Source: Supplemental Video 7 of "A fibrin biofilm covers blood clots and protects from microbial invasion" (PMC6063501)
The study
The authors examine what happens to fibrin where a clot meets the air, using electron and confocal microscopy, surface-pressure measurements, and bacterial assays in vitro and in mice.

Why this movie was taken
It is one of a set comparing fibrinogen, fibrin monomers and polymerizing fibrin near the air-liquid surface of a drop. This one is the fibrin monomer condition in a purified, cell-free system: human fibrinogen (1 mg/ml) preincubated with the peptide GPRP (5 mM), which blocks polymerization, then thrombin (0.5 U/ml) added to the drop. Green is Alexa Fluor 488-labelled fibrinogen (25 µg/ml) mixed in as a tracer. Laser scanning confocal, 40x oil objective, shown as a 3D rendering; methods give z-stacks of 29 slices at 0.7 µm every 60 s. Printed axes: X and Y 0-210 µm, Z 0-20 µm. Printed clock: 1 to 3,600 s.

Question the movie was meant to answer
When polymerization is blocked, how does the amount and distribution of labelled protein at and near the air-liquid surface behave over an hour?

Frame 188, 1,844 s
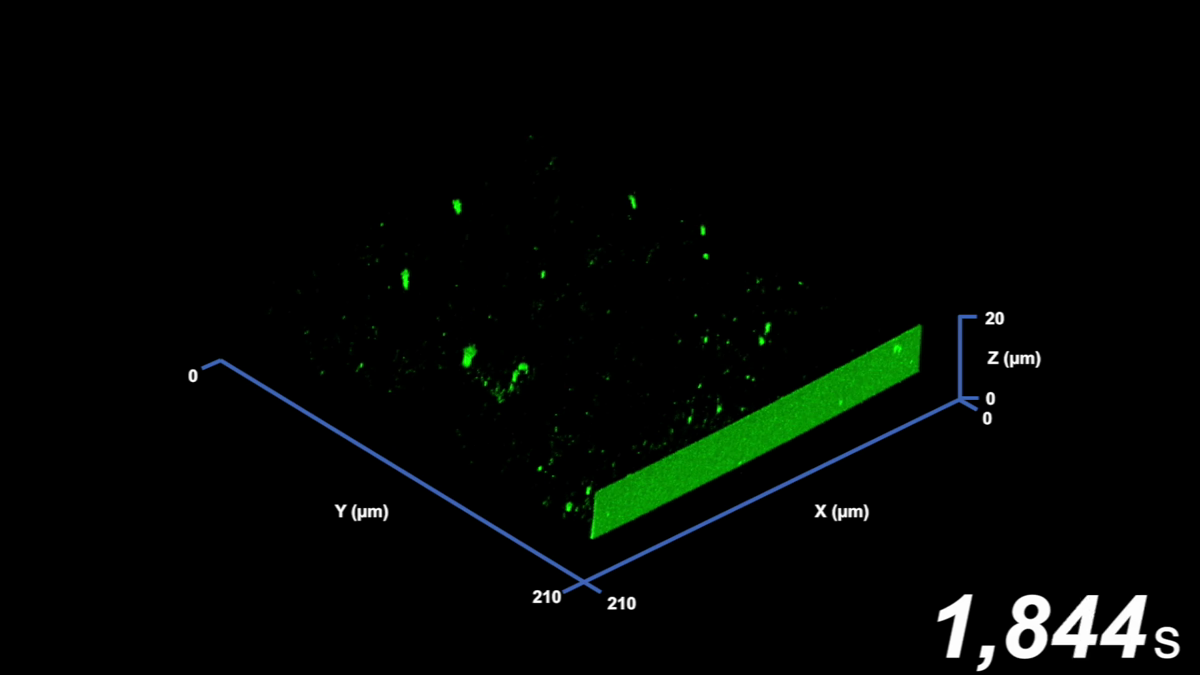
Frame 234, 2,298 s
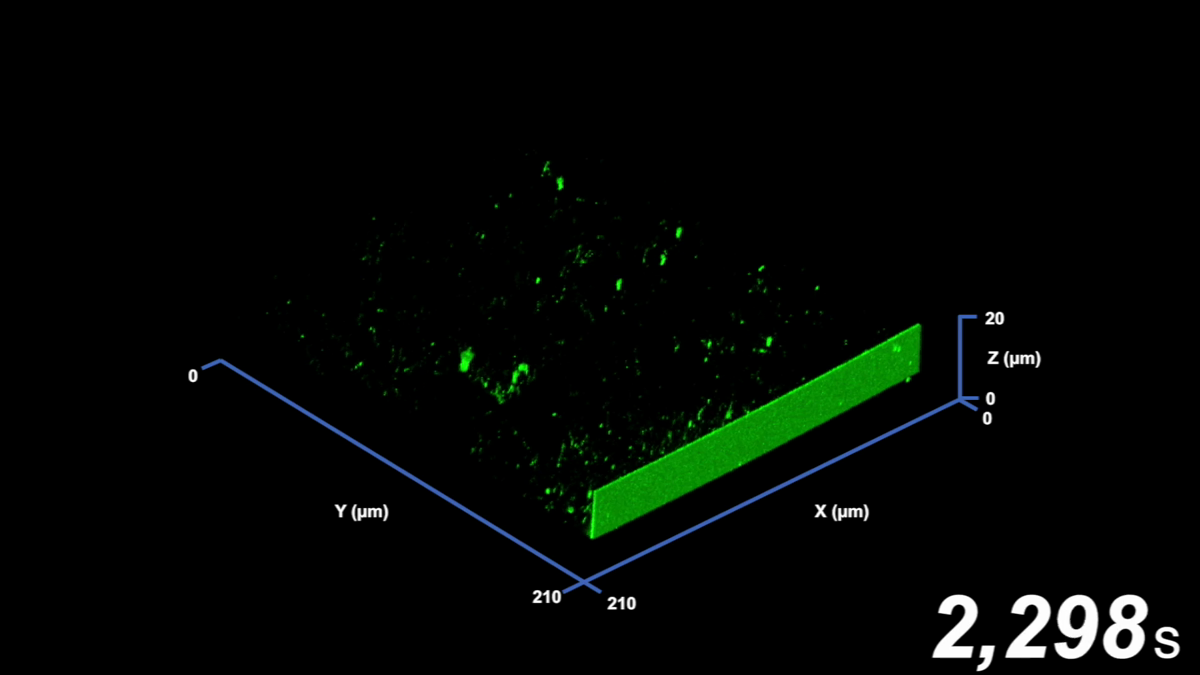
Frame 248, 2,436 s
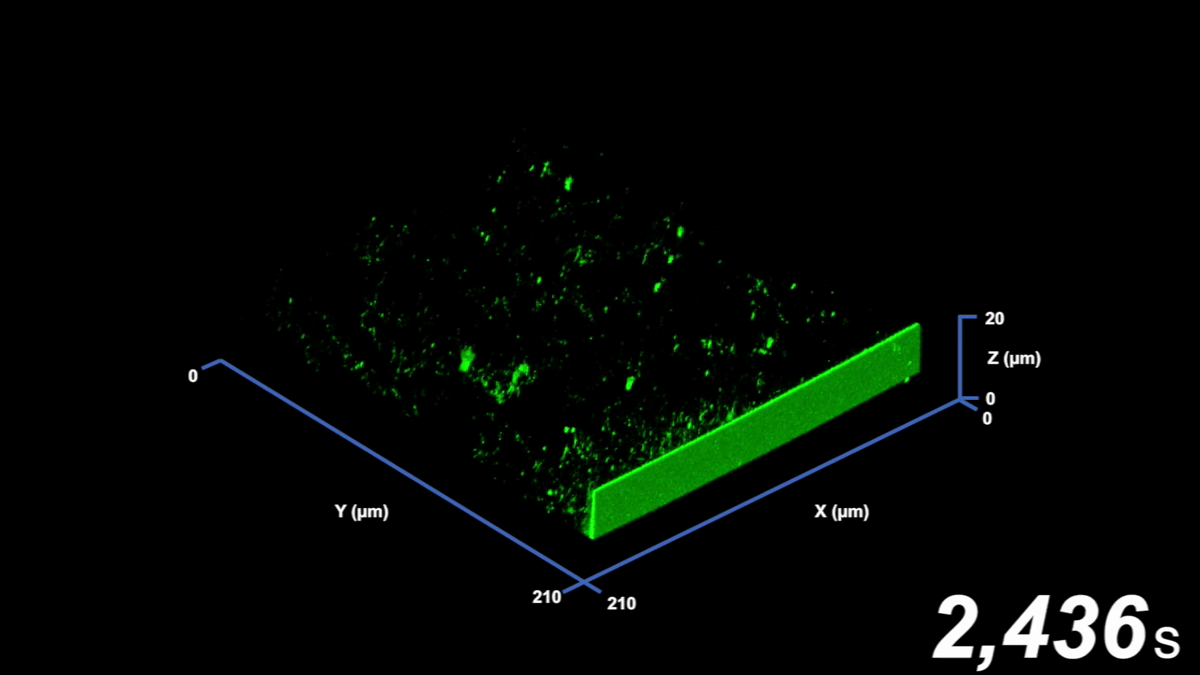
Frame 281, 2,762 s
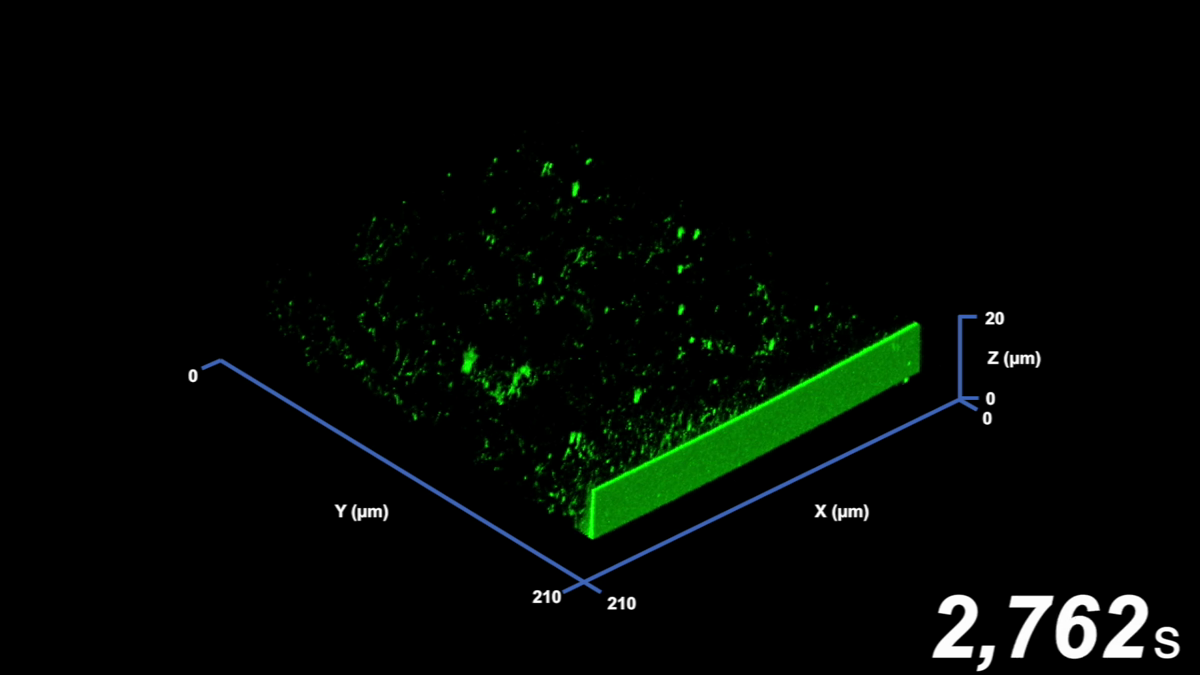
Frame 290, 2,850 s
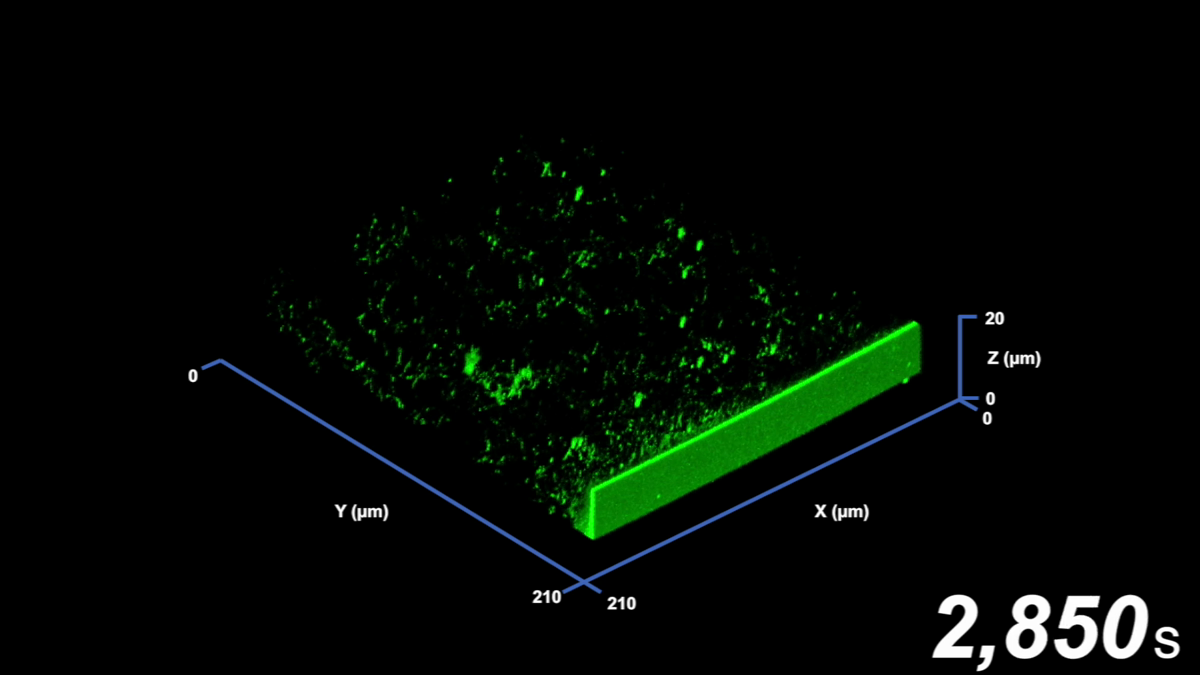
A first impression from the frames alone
Fine fixed deposits multiply after about half an hour although GPRP should block linkage. Seen: from about 1,840 s small labelled specks become numerous. Many keep their places from stack to stack, and new ones fill gaps until about 3,500 s, without forming a connected mesh. Established: GPRP fills the holes for knob A but need not stop every other contact, such as knob B or lateral contacts. Inference: the long lag followed by growth at fixed points looks more like nucleation and growth of a leaking assembly reaction, or of monomer clumps on a surface, than simple monolayer adsorption. The earlier notes found no such growing field in the companion movie without thrombin, so thrombin products may be needed. Alternatives are evaporation concentrating the drop, settling, or a signal rise that reveals existing specks.

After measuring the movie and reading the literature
Clumps still grow where clotting should be blocked
In one of two drops where a peptide was meant to keep clot protein as single molecules, stationary clumps multiplied after about 25 minutes and drifting particles disappeared, at roughly the same time as in the unblocked clot, so that drop probably contained some weak, patchy clot, although this was not tested directly.

Fibrin assembles when knobs exposed by thrombin fit into holes on neighbouring molecules. GPRP fills the holes for knob A, and this movie is presented as fibrin monomers. The first reader saw deposits multiply anyway.

What could not be tested comes first. Nothing here identifies the specks as fibrin, tests knob B, or measures stiffness, and a GPRP drop without thrombin is not available. The only other movie with GPRP and thrombin, in plasma, does not show the effect: it occurs in 1 of 2.

The deposits are real in the rendering. Interior specks rise from 13-43 per stack before 1,341 s to 518 at the end. Before about 1,400 s none stays put beyond chance; after 2,400 s 0.47-0.79 are refound in the next stack, and the result holds at thresholds from 3 to 20. A typical site brightens over several stacks. The field drifts together by some 10-30 pixels, possibly stage or focus drift, and part of the rise comes in unexplained steps.

Purified fibrinogen without thrombin shows no such field (Movie 6), although its display shows dimmer background. Thrombin without GPRP (Movie 2) builds persistent structures over the same period and ends with fibres. Bright particles present in one stack only, hence moving, fall from 4.4 to 0.0 per stack here and from 4.6 to 0.0 in Movie 2, but continue at 4-8 in plasma with GPRP. Dense deposits may hide some movers, and a simpler refinding test was less clear.

I think the block was incomplete and gave a stunted, patchy clot (inferred, about 65%). With 600-fold GPRP-NH2, others saw lateral aggregation delayed but not abolished, and none when the knob B mimic was added (PMC7186824). Against this, onset here is not delayed relative to the unblocked drop. The shared lag may reflect slow thrombin supply, so it does not show nucleation. Local dilution of GPRP by the added thrombin, and clumps growing on the glass, remain possible because depth is not resolved.

The paper prints stills with the specks in Supplemental Figure 5A but plots only the surface sheet, and no passage found discusses them. If the specks are polymer, the late part of the purified monomer curve is less purely monomeric than labelled. Most sheet signal rises earlier and the plasma control looks clean, so the ranking stands. The chemistry is known; what remains is a caveat on one control movie.

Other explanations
1. Poor mixing: thrombin pipetted onto the drop locally dilutes GPRP, so clot fragments form there and spread (12%). Also thrombin-dependent; density is higher near the sheet; not separable in one field.
2. Monomer clumps adsorbing to or settling on glass (12%). For: gives persistence and removal of movers, and may need thrombin; depth is not resolved (left apex 37-41 px tall in the main movie, about 52 in Movie 2, 33-47 in Movie 9). Against: sites brighten over several stacks rather than arriving complete, though growth on glass would do the same.
3. Evaporation concentrating protein (5%). No humid chamber is mentioned for the time series; against: Movies 6 and 9 should share it and do not show it, unless humidity differed.
4. Display or gain revealing existing specks (4%). For: early specks also brighten (39 sites, median 50 at 1,933 s to 129 at 2,771 s) and random places rise. Against: those sites then hold at 118-122 while the count goes on from 379 to 518, and early persistence is at chance at all thresholds. The raw-stack check proposed by the first reader cannot be run.
5. Drift bringing a pre-existing field into view (2%). Against: in-place brightening after drift correction.

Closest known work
Nearest opened: PMC7186824. Same: purified human fibrinogen, thrombin, GPRP-type peptide alone does not fully abolish assembly; GHRP-NH2 does so when added. Differs: bulk turbidity, amide peptide, clear delay, no imaging of deposits, no drop or air surface. Left as new: only that it probably happened in this drop, as a patchy field with loss of moving particles, in a condition labelled monomers.
PMC6063501 (source, passages opened): prints the stills, plots the sheet only.
PMC8260279, PMC8913327 (search abstracts only): soluble fibrin and protofibril clusters assemble on surfaces; relevant to rival 2.
PMC10503960 (abstract only): fibrin films on implant clots; no GPRP seen in the abstract.

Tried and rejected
Frame 251 change (keyframe, dropped). Strict fixity (rejected: common drift). Back-tracing without drift correction (biased, redone). Hand-placed tracks of sheet spots (tracker wandered or failed). Depth from the outline of the cloud (inconclusive; failed for Movie 6). Refind rate of large objects (unmatched objects stayed at roughly 28-52 per window in the main movie, which did not by itself show arrest) replaced by the stricter one-stack-only test. Lag as proof of nucleation (rejected: shared with Movie 2). Direction of drift towards the interface (not separable from stage or focus drift).

